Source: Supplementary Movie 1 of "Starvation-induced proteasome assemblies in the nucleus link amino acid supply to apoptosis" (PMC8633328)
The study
The authors deprive cultured mammalian cells of nutrients and examine how the proteasome, the cell's main machine for degrading ubiquitin-tagged proteins, responds, and how this relates to amino acid supply and cell fate.

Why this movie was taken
It is part of the basic live description of starved cells. IMR90 cells (primary human fetal lung fibroblasts) stably express PSMB4-GFP, a subunit of the proteasome's 20S catalytic particle fused to GFP (green; brighter where more of the tagged subunit is present). The cells were kept in HBSS, a salt solution with glucose as the only nutrient, for 1 h 30 min before use for imaging, with no added drug described. Single panel, widefield (epi) fluorescence, 63x oil objective; the methods say z-series are shown as maximum projections. The printed clock runs from 0 to about 4 h 06 min over 82 frames, about 3 min apart on average (the general methods state 5 min). Scale bar 10 µm.

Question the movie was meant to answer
Does the distribution of the tagged proteasome subunit within the cells change during starvation and, if so, when, where and how?

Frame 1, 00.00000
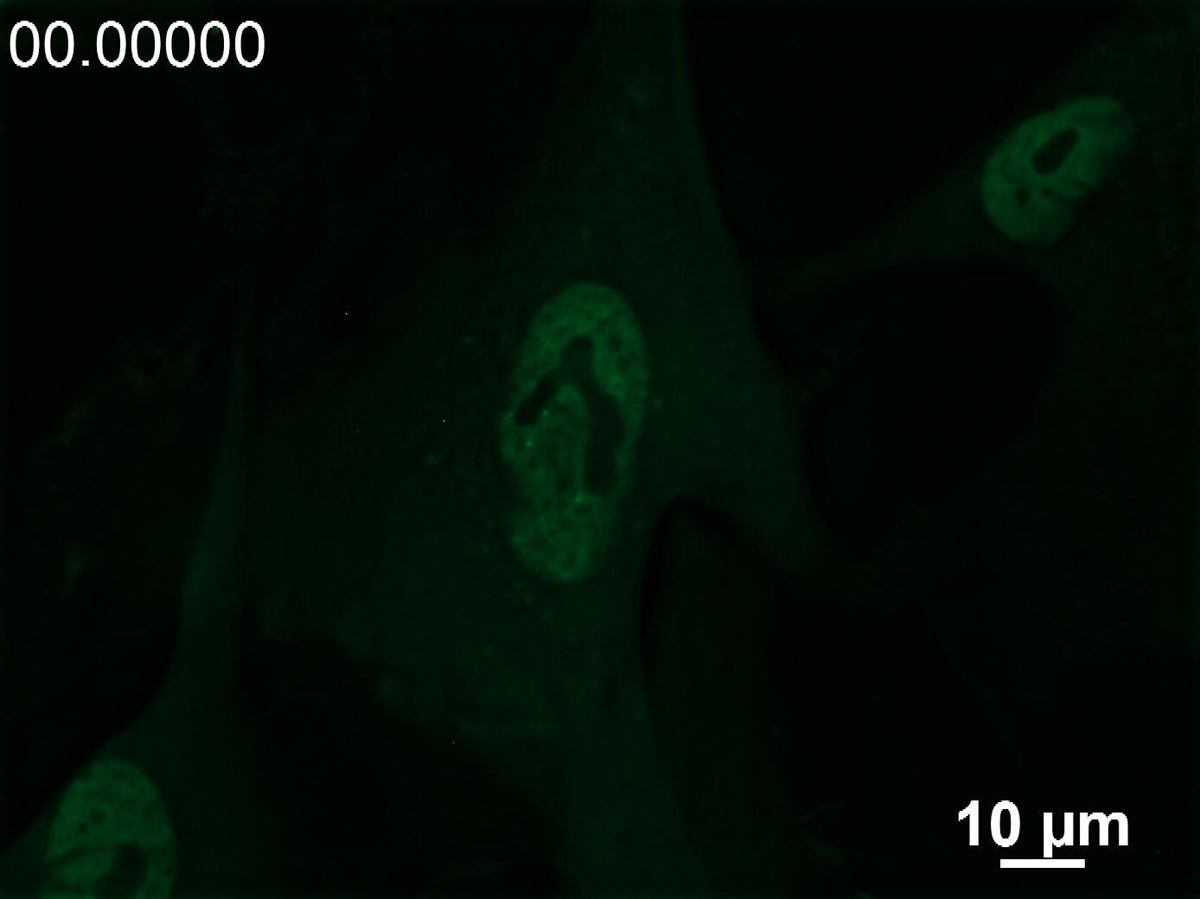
These primary lung fibroblasts carry PSMB4-GFP, which reports the proteasome's 20S core: a barrel that, capped by 19S regulatory particles, unfolds and degrades ubiquitin-tagged proteins into peptides that peptidases turn back into amino acids. In growing mammalian cells, proteasomes occupy both nucleus and cytoplasm and diffuse freely, usually more concentrated in the nucleus. HBSS supplies glucose but no amino acids, so the cells must draw on their own protein, through autophagy and the proteasome; known responses include lower mTORC1 activity and reduced translation. The movie asks whether the proteasome pool is rearranged under that pressure.

About 1 h 30 min into starvation, all three cells with visible nuclei still hold PSMB4-GFP mainly in the nucleoplasm, with a weaker, diffuse pool through the spread cytoplasm. The large dark nuclear bodies are most likely nucleoli, which proteasomes largely avoid, and the finer mottling probably reflects dense chromatin. The central nucleus also contains a few small bright puncta, some beside the nucleoli, which could be early proteasome clusters or pre-existing nuclear bodies. Faint perinuclear cytoplasmic specks could be vesicles or autofluorescent lysosomes. GFP cannot distinguish assembled 20S from free subunit, and no fed cell is shown, so starvation may already have altered this baseline.

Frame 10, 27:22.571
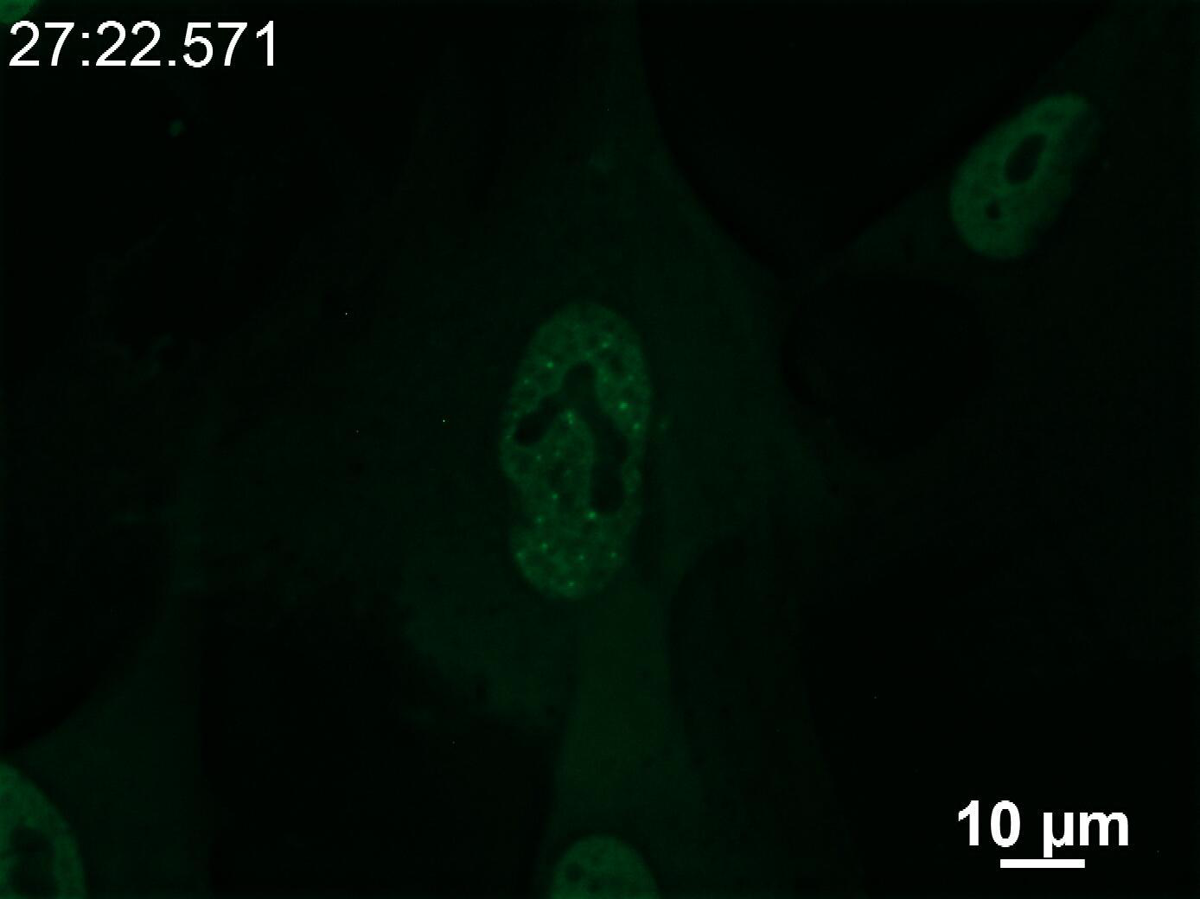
The central fibroblast is now gathering part of its nuclear proteasome pool into foci. PSMB4-GFP stays mostly diffuse for the first 12 min or so. A few clear puncta stand out by about 18 min, and by 27 min roughly twenty or more are scattered through the nucleoplasm, some along nucleolar borders but none evident inside nucleoli. No comparable foci form in its cytoplasm.

This speed favours local concentration of existing subunits over new synthesis, which amino acid shortage should limit. In hyperosmotically stressed cells, nuclear proteasomes condense with ubiquitinated proteins and the shuttle factor RAD23B; a similar multivalent, ubiquitin-driven assembly is plausible here, but recruitment to existing bodies such as PML bodies is also possible. The nucleoplasm dims, as recruitment would predict, but bleaching could contribute, since the neighbour's focus-free nucleus dims too.

That neighbour remains diffuse, so cells respond asynchronously. Fibroblasts also keep moving, so starvation has not stopped motility.

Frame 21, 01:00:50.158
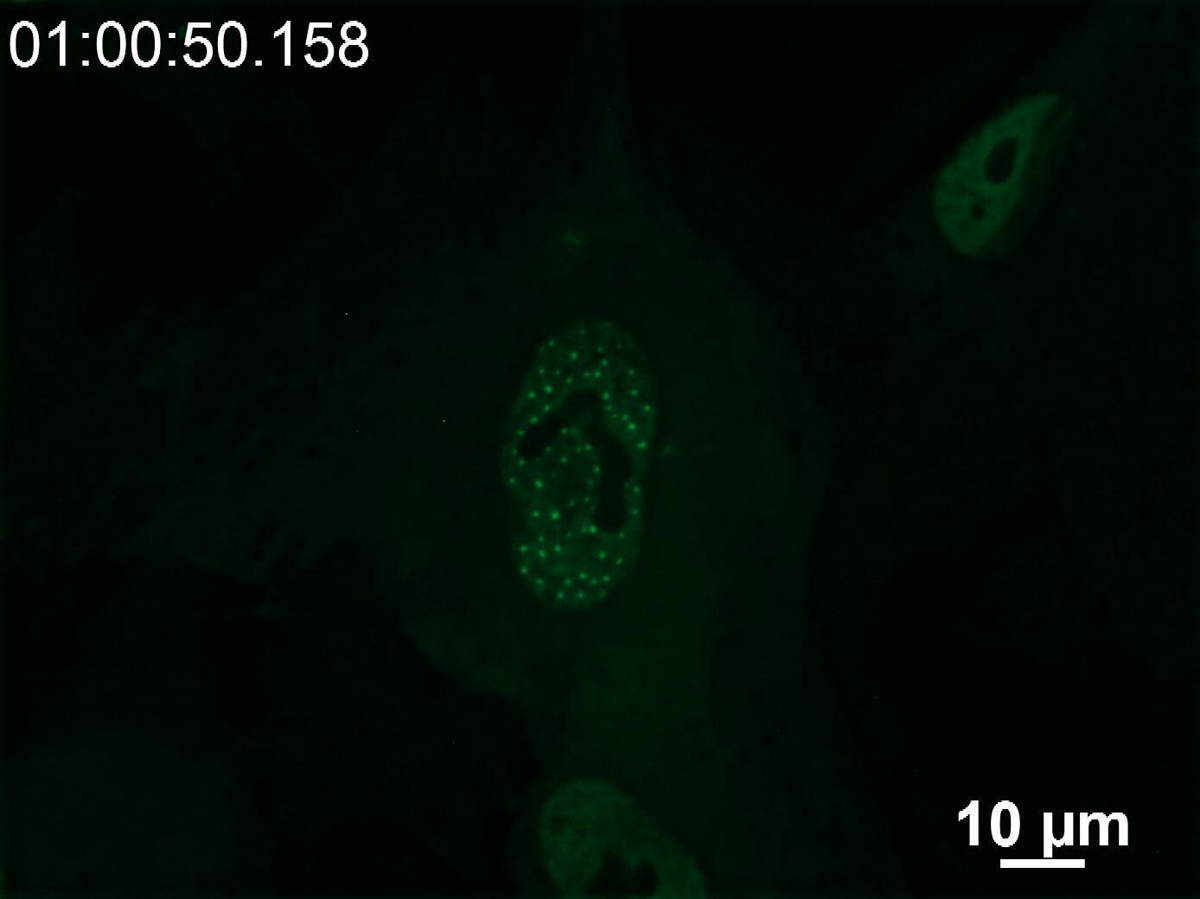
The central fibroblast keeps moving its nuclear proteasomes from a dispersed pool into foci. PSMB4-GFP puncta rise from a couple of dozen to roughly seventy, and they brighten by about half. Most of the increase comes by about 42-48 min, with slower change afterwards. The nucleoplasm between them dims by about a tenth while the nucleus as a whole, foci included, keeps the same average signal. That is what recruitment from the soluble pool predicts. Dimming of the nucleoplasm alone would not show it, because the lower neighbour's nucleus also dims without forming any foci.

The foci stay small, similar in size and spread outside the nucleoli, without obvious coarsening into a few large bodies. That pattern suggests many nucleation sites, perhaps ubiquitinated substrates held in place by chromatin. So many foci also make PML bodies less likely as the only sites, since most mammalian nuclei contain fewer.

The cytoplasm remains largely diffuse, with no matching foci. Both neighbouring nuclei still in view remain diffuse about 2.5 h into starvation, so nutrient loss alone does not set the timing. Whether the foci degrade or store proteins cannot be told from GFP.

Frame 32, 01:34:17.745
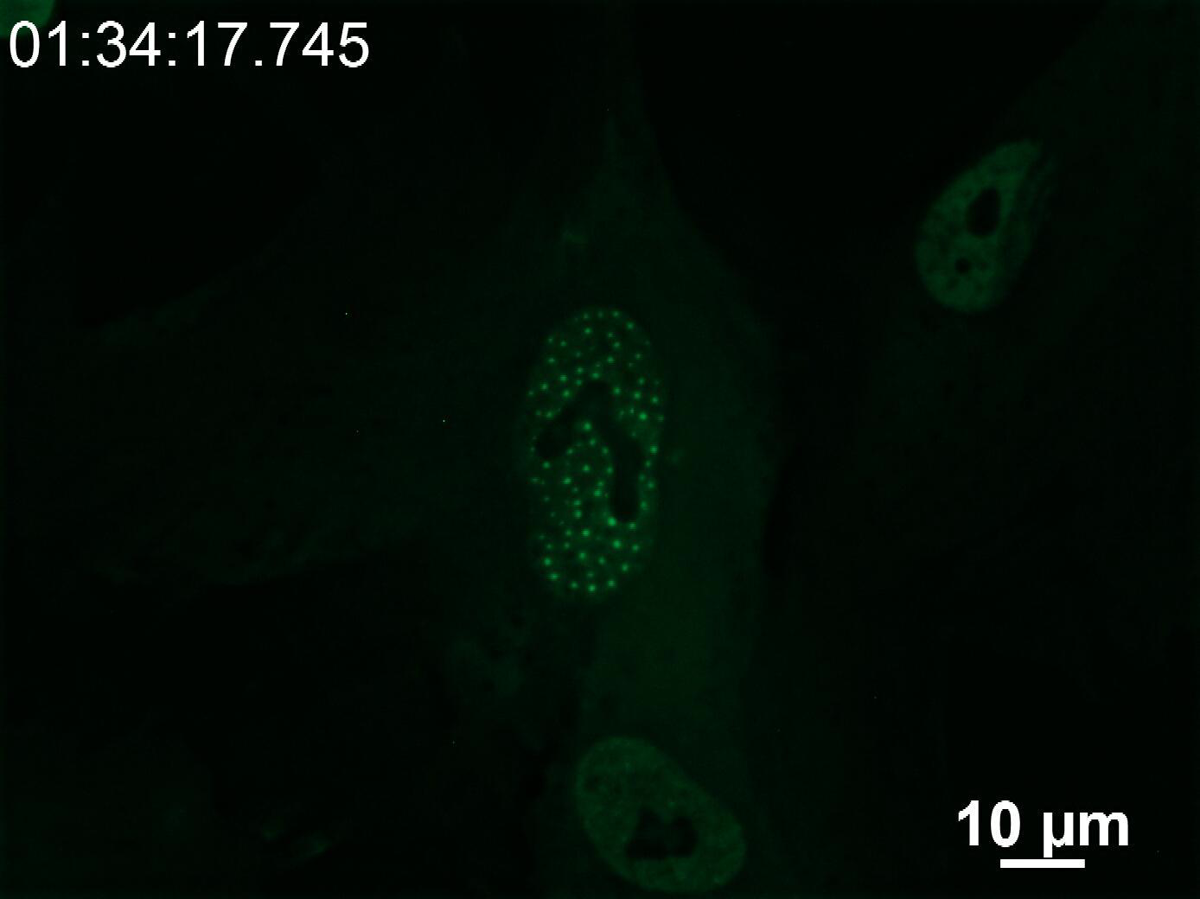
The central fibroblast has now settled into holding its nuclear proteasomes in a stable set of foci. PSMB4-GFP puncta rise only slightly, to perhaps seventy or eighty, and remain small, well separated and outside the nucleoli, while the dim nucleoplasm loses a little more signal. The earlier rapid recruitment has therefore slowed towards a plateau, probably because a lower soluble pool now balances exchange with the foci or because binding sites are filled. GFP brightness alone cannot show whether subunits still exchange.

The foci persist for over half an hour without obvious coarsening, which fits condensates held apart by chromatin, though attachment to fixed sites would look the same. The cytoplasm still forms no matching foci, so whatever drives assembly seems confined to the nucleus.

Both neighbouring nuclei stay essentially diffuse about 3 h into starvation, and their gradual dimming points to some bleaching throughout. The central cell's margin also draws inward on one side, consistent with continued motility.

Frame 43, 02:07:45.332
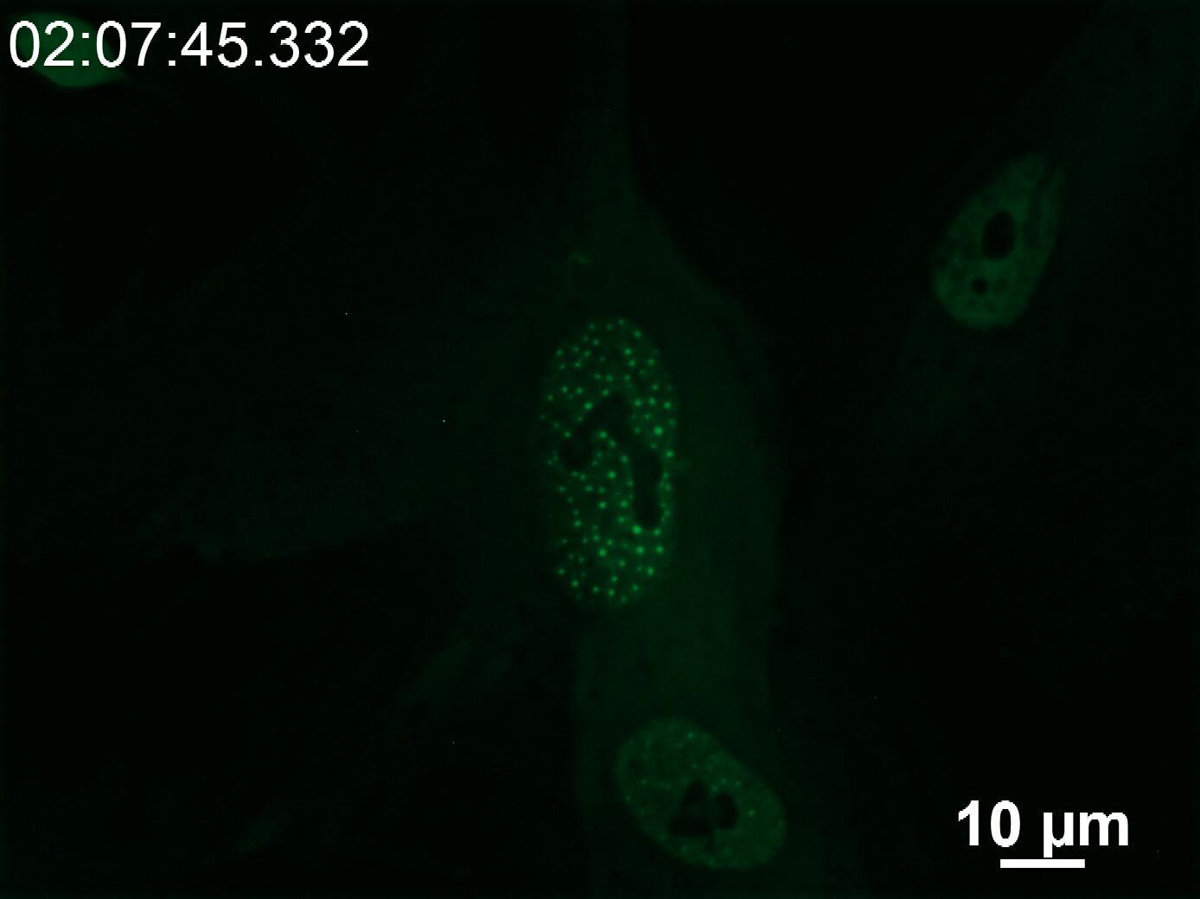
The lower neighbouring fibroblast has now begun moving its own nuclear proteasomes into foci, so the response is not peculiar to the central cell. The first clear PSMB4-GFP puncta emerge by about 1 h 37-1 h 43, and by 2 h 08 about two dozen lie outside its nucleoli. Its nucleoplasm has not dimmed, which suggests an early recruitment stage with most of the pool still soluble. This cell starts roughly 80 min after the central one, while the right-hand nucleus, and one entering at the field's edge, stay diffuse. Such staggered onset suggests a threshold each cell crosses at its own time, perhaps set by amino acid reserves or ubiquitinated substrate load. Accumulated light stress could contribute, though the right-hand cell has shared the illumination without responding.

In the central nucleus, foci can fuse. Two neighbours below the curved nucleolus close from about 1.5 µm to 1 µm and by about 1 h 50 are one brighter focus, with a signal close to the sum of the two, which then stays single. That favours liquid-like condensates over proteasomes bound to fixed sites. Such joining is rare enough that the dense set stays small and separate overall.

The lower nucleus also advances about 6 µm toward the central one, so the cells still migrate. Neither responding cell forms matching cytoplasmic foci.

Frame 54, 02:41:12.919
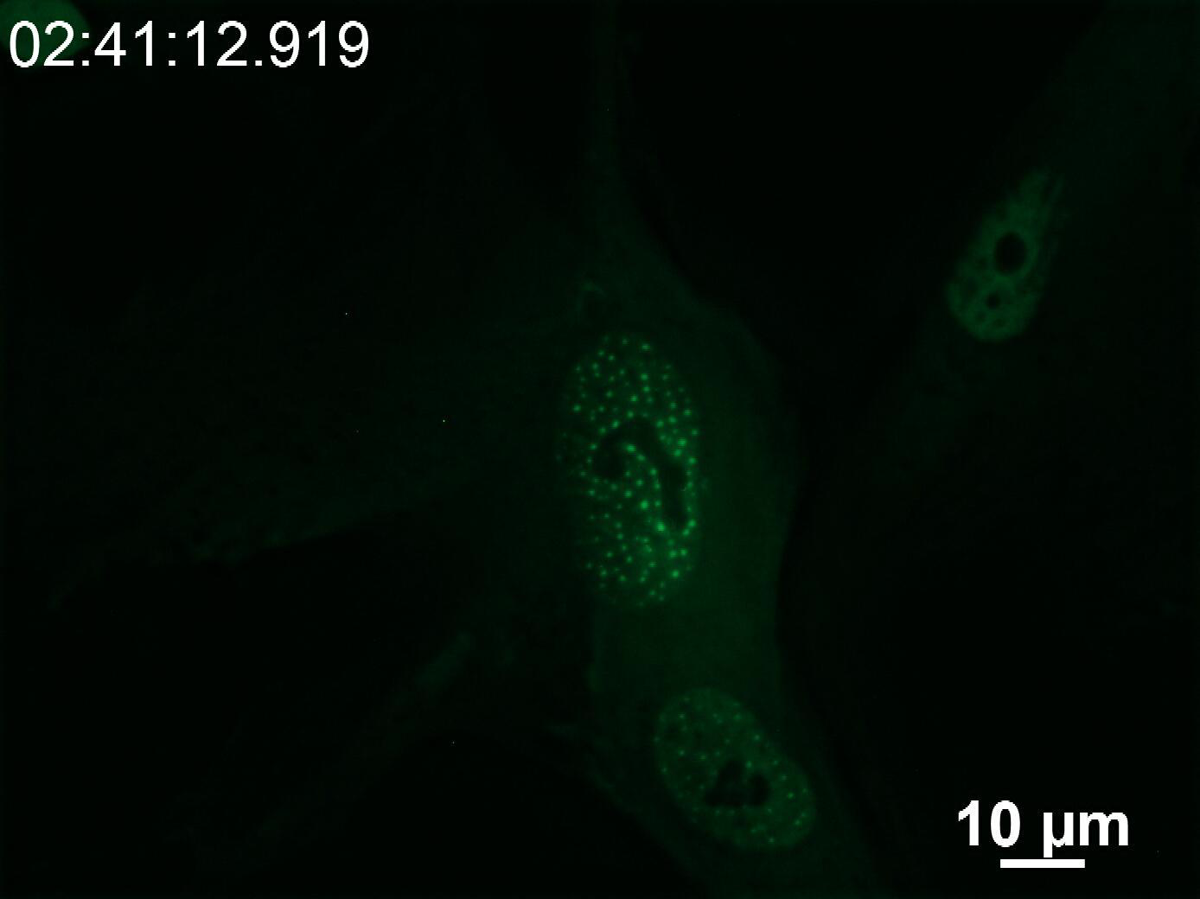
The lower fibroblast keeps moving nuclear proteasomes into foci, but more gradually than the central cell did. Its PSMB4-GFP puncta rise to about thirty-five or forty. Over 33 min they do not reach the density the central cell gained in about 20. A smaller supply of whatever nucleates the foci, probably ubiquitinated substrate, could explain this, as could a lower proteasome concentration. Its nucleoplasm keeps about the same brightness, so much of its pool probably remains soluble.

The central cell holds its dense set without obvious coarsening. As its nucleus drifts about 3.5 µm, the nucleolar outline bends from two arms into a hook, so the nucleus is probably tilting or deforming. Across that change only some foci can still be matched, but a row along the inner curve of the nucleolus keeps its place. That supports local confinement by chromatin, at least near the nucleolus.

The lower nucleus moves about 5 µm and ends closer to the central one.

The right-hand nucleus narrows and looks folded at one end, probably from mechanical strain as the cell changes shape, but its proteasomes stay diffuse more than 4 h into starvation. Neither responding cell forms matching cytoplasmic foci.

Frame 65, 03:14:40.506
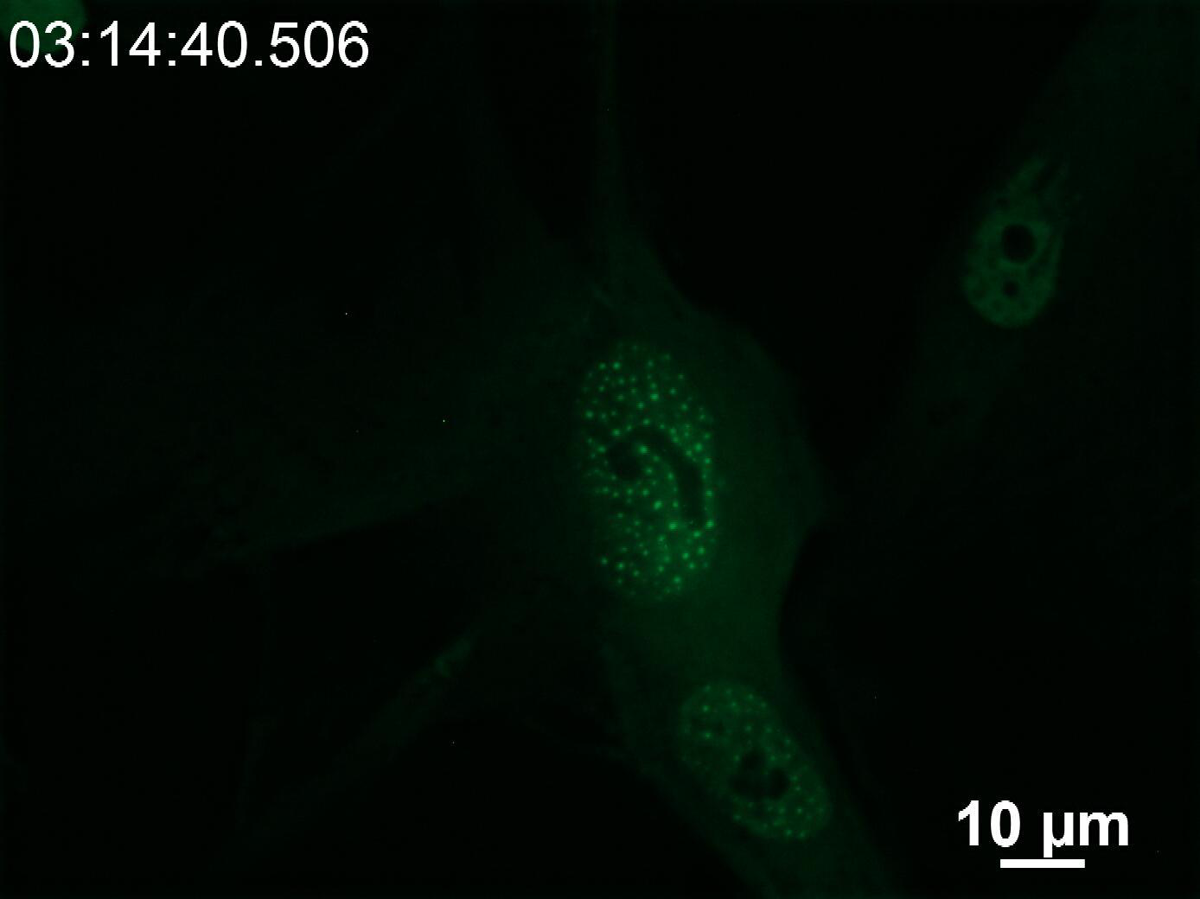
Both responding nuclei mostly maintain the arrangement they had already reached. The central nucleus keeps its dense set of PSMB4-GFP foci as it drifts a couple of micrometres, and they neither coarsen into large bodies nor disperse. They have now lasted more than two hours, so whatever holds them together remains in place or is continually renewed. The lower nucleus first gains a few more, reaching about forty-five by 2 h 53, then shows only about thirty clear ones at the end. Its nucleoplasm brightens slightly rather than dims and its foci blur a little, so a shift in focus or a thicker cell may hide some of them, although partial release is possible.

No cytoplasmic foci appear. This differs from glucose-starved yeast, where proteasomes collect in cytoplasmic storage granules (PMC11911490); here glucose is still available. Nuclear export cannot be judged, because nucleoplasm and cytoplasm both grow brighter as the central cell narrows and probably thickens.

The lower nucleus has come about 10 µm closer to the central one since 1 h. Its cell began as a distinct process overlapping the central cell, so the two responders are most likely separate cells moving over each other.

The right-hand nucleus looks more deeply folded, yet stays diffuse about 4 h 45 min into starvation, so deformation alone does not trigger foci.

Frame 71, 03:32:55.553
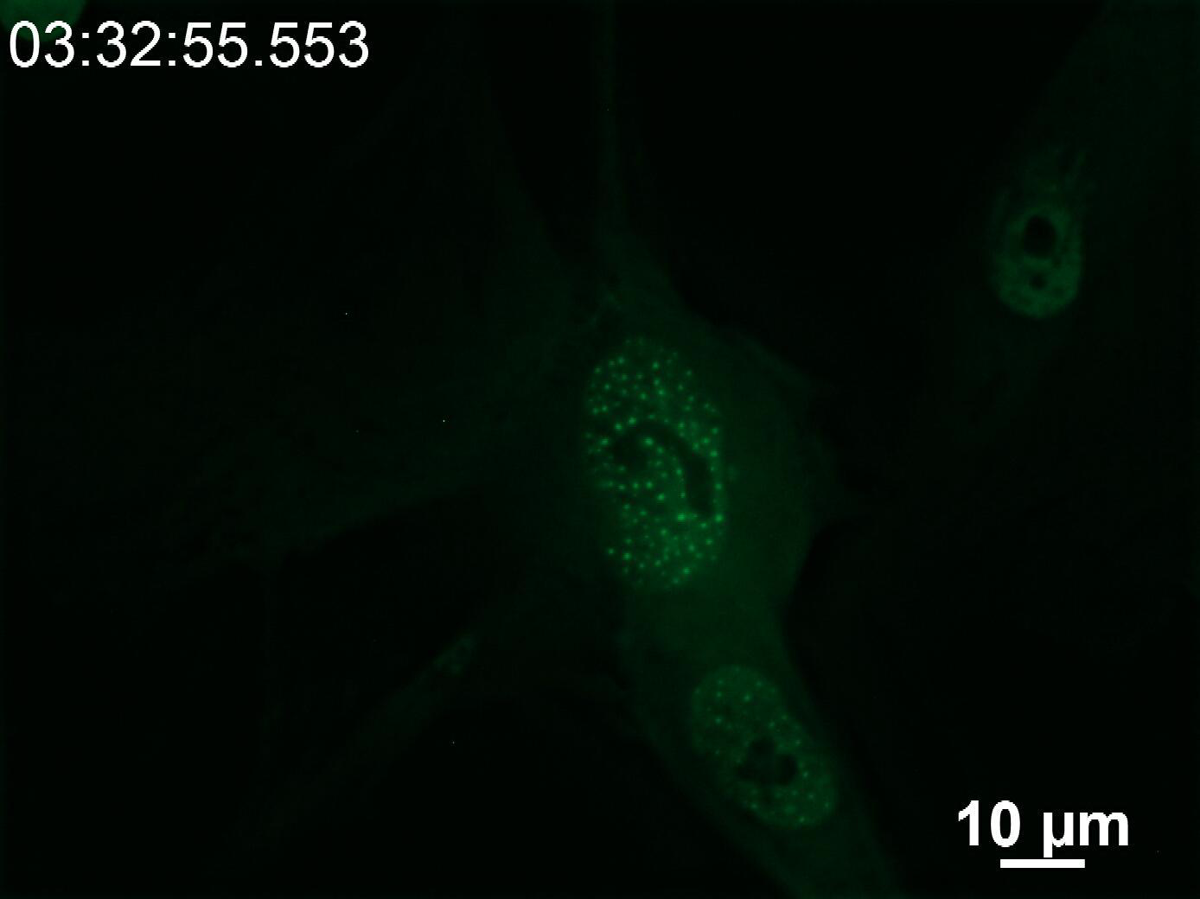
The proteasome arrangement is essentially steady while the cells around it keep moving. The central nucleus shifts about a micrometre and carries its dense set of PSMB4-GFP foci along, still small, separate and outside the nucleolus. Many keep their places relative to the curved nucleolus, so they move with the nuclear interior rather than wandering through it. The lower nucleus also holds its sparser foci, with no clear gain, which supports the levelling off noted earlier.

The central cell's thin margin spreads outward by a few micrometres on the side facing the right-hand cell and forms irregular projections. This is probably actin-driven protrusion, so the cell can still power motility with its proteasomes clustered, probably helped by the glucose in HBSS.

The right-hand nucleus loses definition at its folded end and looks shorter, through further folding, tilting or part of it leaving focus. Its nucleoplasmic proteasomes stay diffuse about 5 h into starvation, so this cell still has not joined the response.

